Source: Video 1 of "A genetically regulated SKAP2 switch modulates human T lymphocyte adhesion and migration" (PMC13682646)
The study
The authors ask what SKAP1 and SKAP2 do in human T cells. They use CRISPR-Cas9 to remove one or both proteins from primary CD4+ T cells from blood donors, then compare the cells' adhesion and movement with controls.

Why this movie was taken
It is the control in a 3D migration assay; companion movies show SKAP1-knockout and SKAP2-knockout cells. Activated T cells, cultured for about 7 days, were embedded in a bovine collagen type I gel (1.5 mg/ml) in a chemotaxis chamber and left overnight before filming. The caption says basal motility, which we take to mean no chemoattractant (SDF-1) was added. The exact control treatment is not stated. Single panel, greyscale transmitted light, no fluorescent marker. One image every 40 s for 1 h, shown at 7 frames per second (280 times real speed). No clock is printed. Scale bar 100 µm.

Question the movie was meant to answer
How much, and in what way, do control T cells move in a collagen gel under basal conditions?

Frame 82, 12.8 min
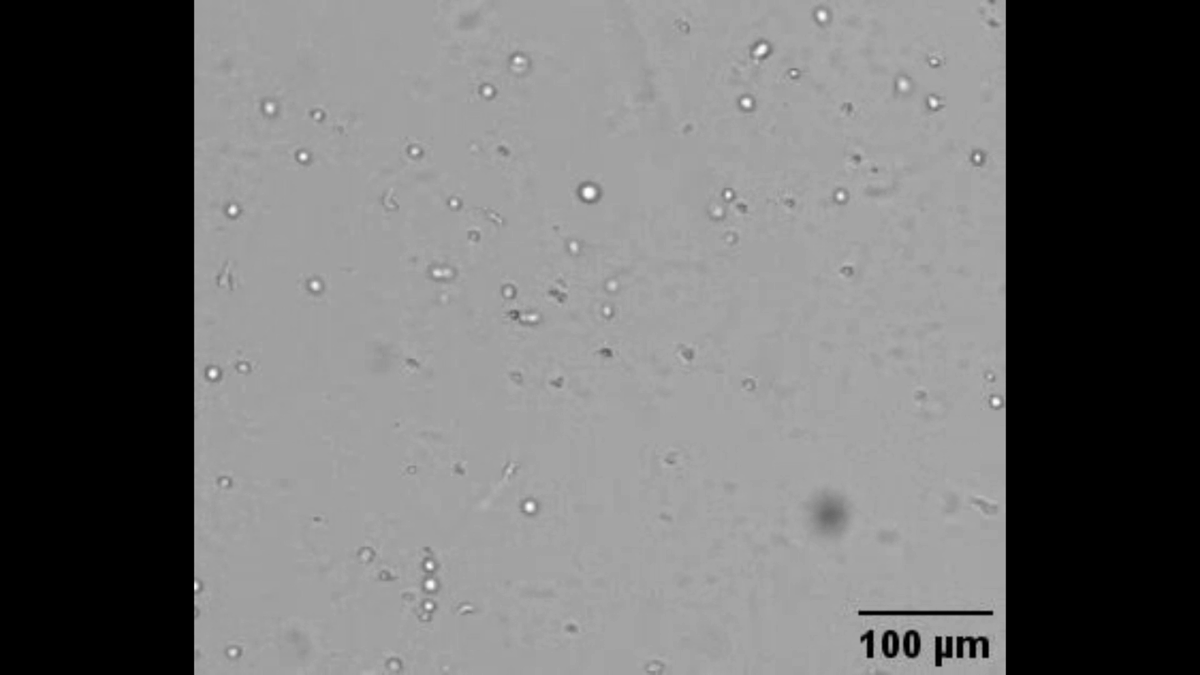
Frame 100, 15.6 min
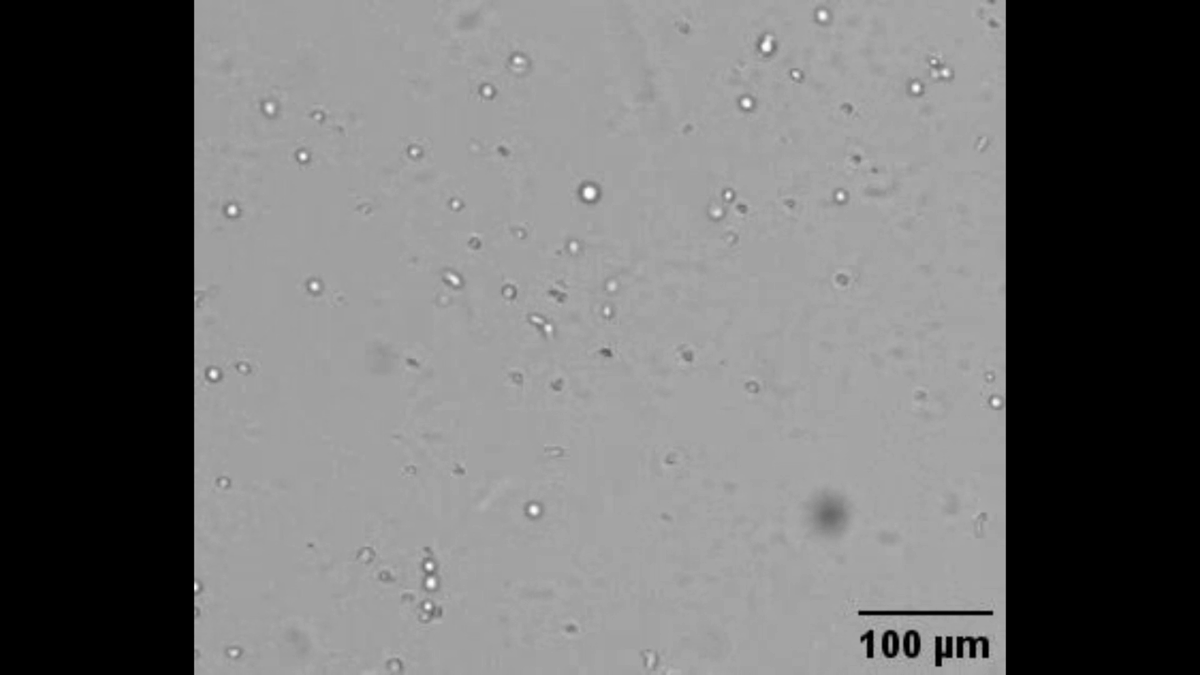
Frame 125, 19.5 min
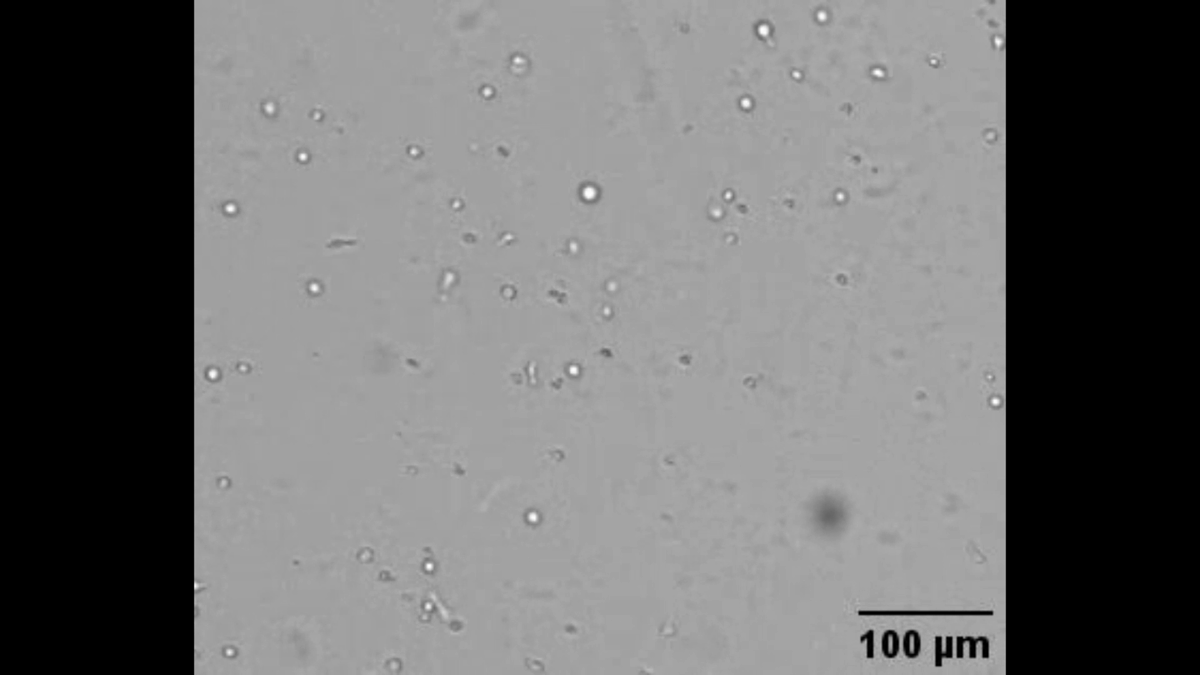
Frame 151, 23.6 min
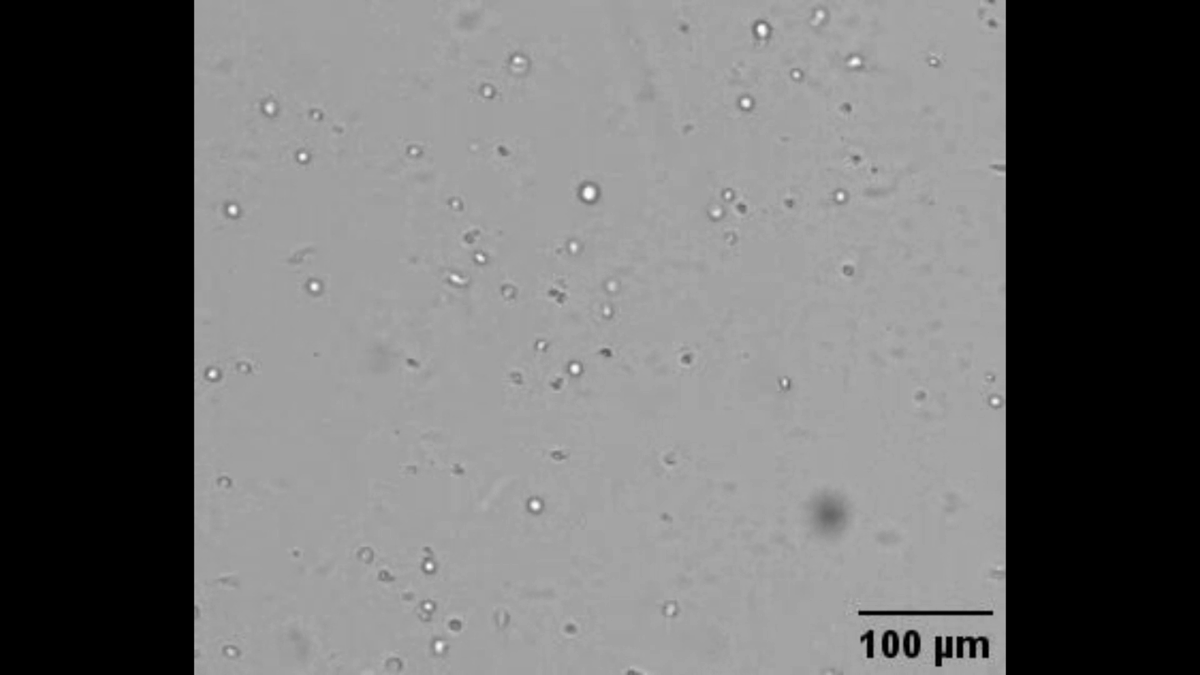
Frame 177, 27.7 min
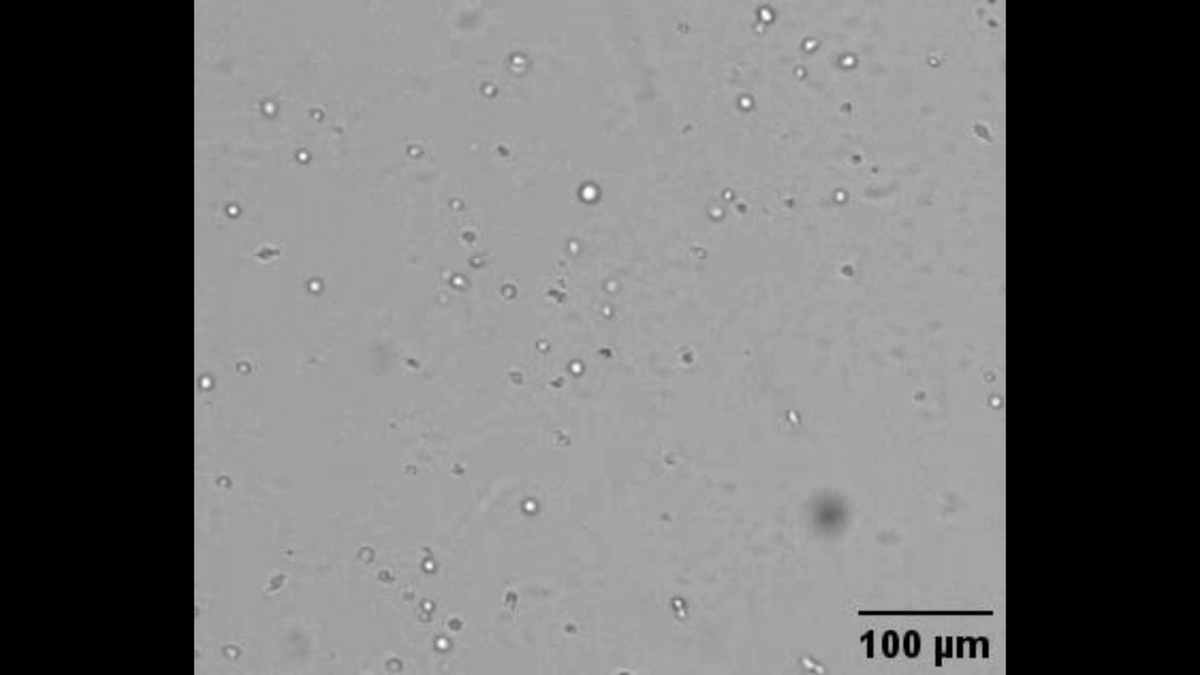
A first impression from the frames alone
A supposedly stationary round T cell makes a small out-and-back excursion and returns to its starting place. Seen: the notes treat this cell as fixed and round until about 37.8 min. In the close-ups it holds one place to 15.3 min, sits about 7-8 µm lower by 17.0-19.5 min, starts back by 22.2 min and is within 1-2 µm of its old place by 23.6-25.7 min, round throughout. The lower-left column does not shift the same way, so it is not stage or gel drift. A smaller shift (about 3 µm) may occur at 1.6 min and reverse by 2.7 min. Established: a crawling cell rarely returns exactly to its start without elongating, whereas collagen recoils elastically. Inference: the cell may be carried by local matrix strain, perhaps from an unseen cell at another depth, or be tethered and spring back; a rounded, blebbing cell rocking in its own cavity is an alternative. Passive matrix displacement would matter for motility scoring, because it can look like movement.

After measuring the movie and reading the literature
A resting T cell hops away and returns
One round, apparently resting T cell in a collagen gel moved about 8 µm sideways, waited several minutes, came back to within half a micrometre of its starting place, and later crawled away; what moved it could not be settled.

The cause of this movement was not tested and cannot be with this movie: there is no marker in the gel within 30 µm of the cell, and the one nearby structure, a faint streak, partly contradicts the reading I prefer.

What is seen is one event in one cell, with a smaller one in the same cell at the start. Tracked to about 0.3 µm, the round cell held one place until 14.8 min, moved about 8 µm within three images, stayed for about three minutes, paused on return some 4.5 µm from home, and was home by 24.3 min, its mean place within 0.5 µm of before. Static bodies 60 µm and further away shifted about 0.1-0.3 µm, and the cell's core and dark ring did not change in the main event. Drift and focus do not explain it.

How common is it? Of 30 bright tracks of useful length, a loose screen found 7 returning events in 6 cells, but only 3 cells stayed round throughout, and the other two moved only about 4 µm. Two of those three later crawled off; one stayed for the hour. The knockout movies gave none, but their cells are mostly dark and the dark-mode screen is insensitive.

I narrowly prefer the cell's own displacement between resting sites (about 50%). It was alive and later crawled; it moved in steps, with plateaus, at ordinary T-cell speed, and its last step home left the outward path. Cell (316,269) made a round toggle with no moving body detected within 60 µm when it began, although paused cells could be missed.

Elastic carriage by collagen, the first reader's idea, keeps about 35%. The streak's end, 34 µm away, shifted up to about 1.9 µm the same way and back; a mid-streak point did likewise; and a crawling cell was 44-48 µm away throughout. Against it, the streak shows nearly the same offset in the first images without matching cell motion, other streak points do not follow, the displacement pointed away from the neighbour, and closer passes moved the cell at most about 0.5 µm.

The paper plots population speed and displacement; in the text and legends I read there is no such excursion, and the figure images were unavailable. Stopped T cells in collagen that test routes and retract are known (PMC9090490). What is left is a whole-body return in one human CD4 cell. Its excursions lift this cell's mean speed over 36 min from about 0.7 to 1.5 µm/min with almost no net displacement.

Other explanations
1. Carried by local collagen strain that springs back (about 35%). For: round throughout; exact return; the streak's lower knob, 34 µm away, moves the same way by up to about 1.9 µm at frames 107-137 and back at 141 (Spearman 0.58, nominal p 0.003 over k20-43, overstated because many images repeat). A mid-streak point follows the cell (rho 0.78 for k>=23, slope 0.29), and a synthetic cell-only move does not shift the ridge. Template matching gave the streak end 0.99 µm and several bodies 60-97 µm away 0.4-0.7 µm the same way, though centroid tracking gave mostly 0.1-0.5 µm. A crawling neighbour was 44-48 µm away during the whole excursion, and another at 42-46 µm during the early one. Against: the streak is only about 10 grey levels above background and updated in blocks; its knob is 1.2-1.75 µm off at k0-1 and near 0.5 µm at k2-3, when the cell was displaced most. Other streak points do not follow. Displacement points away from the neighbour, and the neighbour is still at 44 µm at k36-37 with the cell home. Movers at 21-37 µm (k10-22) and 17-28 µm (k48-52) caused at most about 0.5 µm. The cell leaves two images after the last close pass, so a contact-triggered departure is possible but untested.
2. Rounded or tethered cell rocking in its own cavity (about 13%). For: round, repeatable sites. Against: 8 µm is about a cell diameter. The cavity was not imaged, so this is hard to separate from the best explanation.
3. Drift, focus or codec artefact (about 2%): opposed by static bodies and the constant ring profile.

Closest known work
NEAREST: PMC9090490 (opened at passages). Mouse CD8 T cells in 3D collagen without chemoattractant show run-and-stop migration; in the stop mode the centroid shifts relative to the uropod, and some cells test routes with extensions and retractions, uropod relatively static, before committing. Same: probing by a stopped T cell. Differs: there the rear stays and the shape changes; here the round body itself moves 8 µm and returns. That whole-body return, in one human CD4 cell, is all that is left as new. PMC6478854 (opened at passages): macrophages dragged passively with collagen pulled by fibroblasts, tracks corrected with beads; slow (0.82 µm/min). PMC6414652 (opened at passages): stretch and recoil carries mesenchymal cells forward, not back. PMC8416057 (opened at passages): human CTL speed and persistence in collagen; no return excursions in the passages read. Search was limited to openly licensed papers (10 searches), so absence is weak.

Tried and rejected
Focus change: profile constant in the main excursion, slightly different at k1-3. Global drift: about 0.2 µm only. Visible neighbour as puller: timing matches, direction and closer passes do not. Streak as strain gauge: first fit noisy, overlain by a crawling cell at k9-22; second fit and knob weakly positive; codec effects not simulated. First screen of V2/V3 gave mainly low-contrast, edge or elongated hits; an earlier run failed on memory.

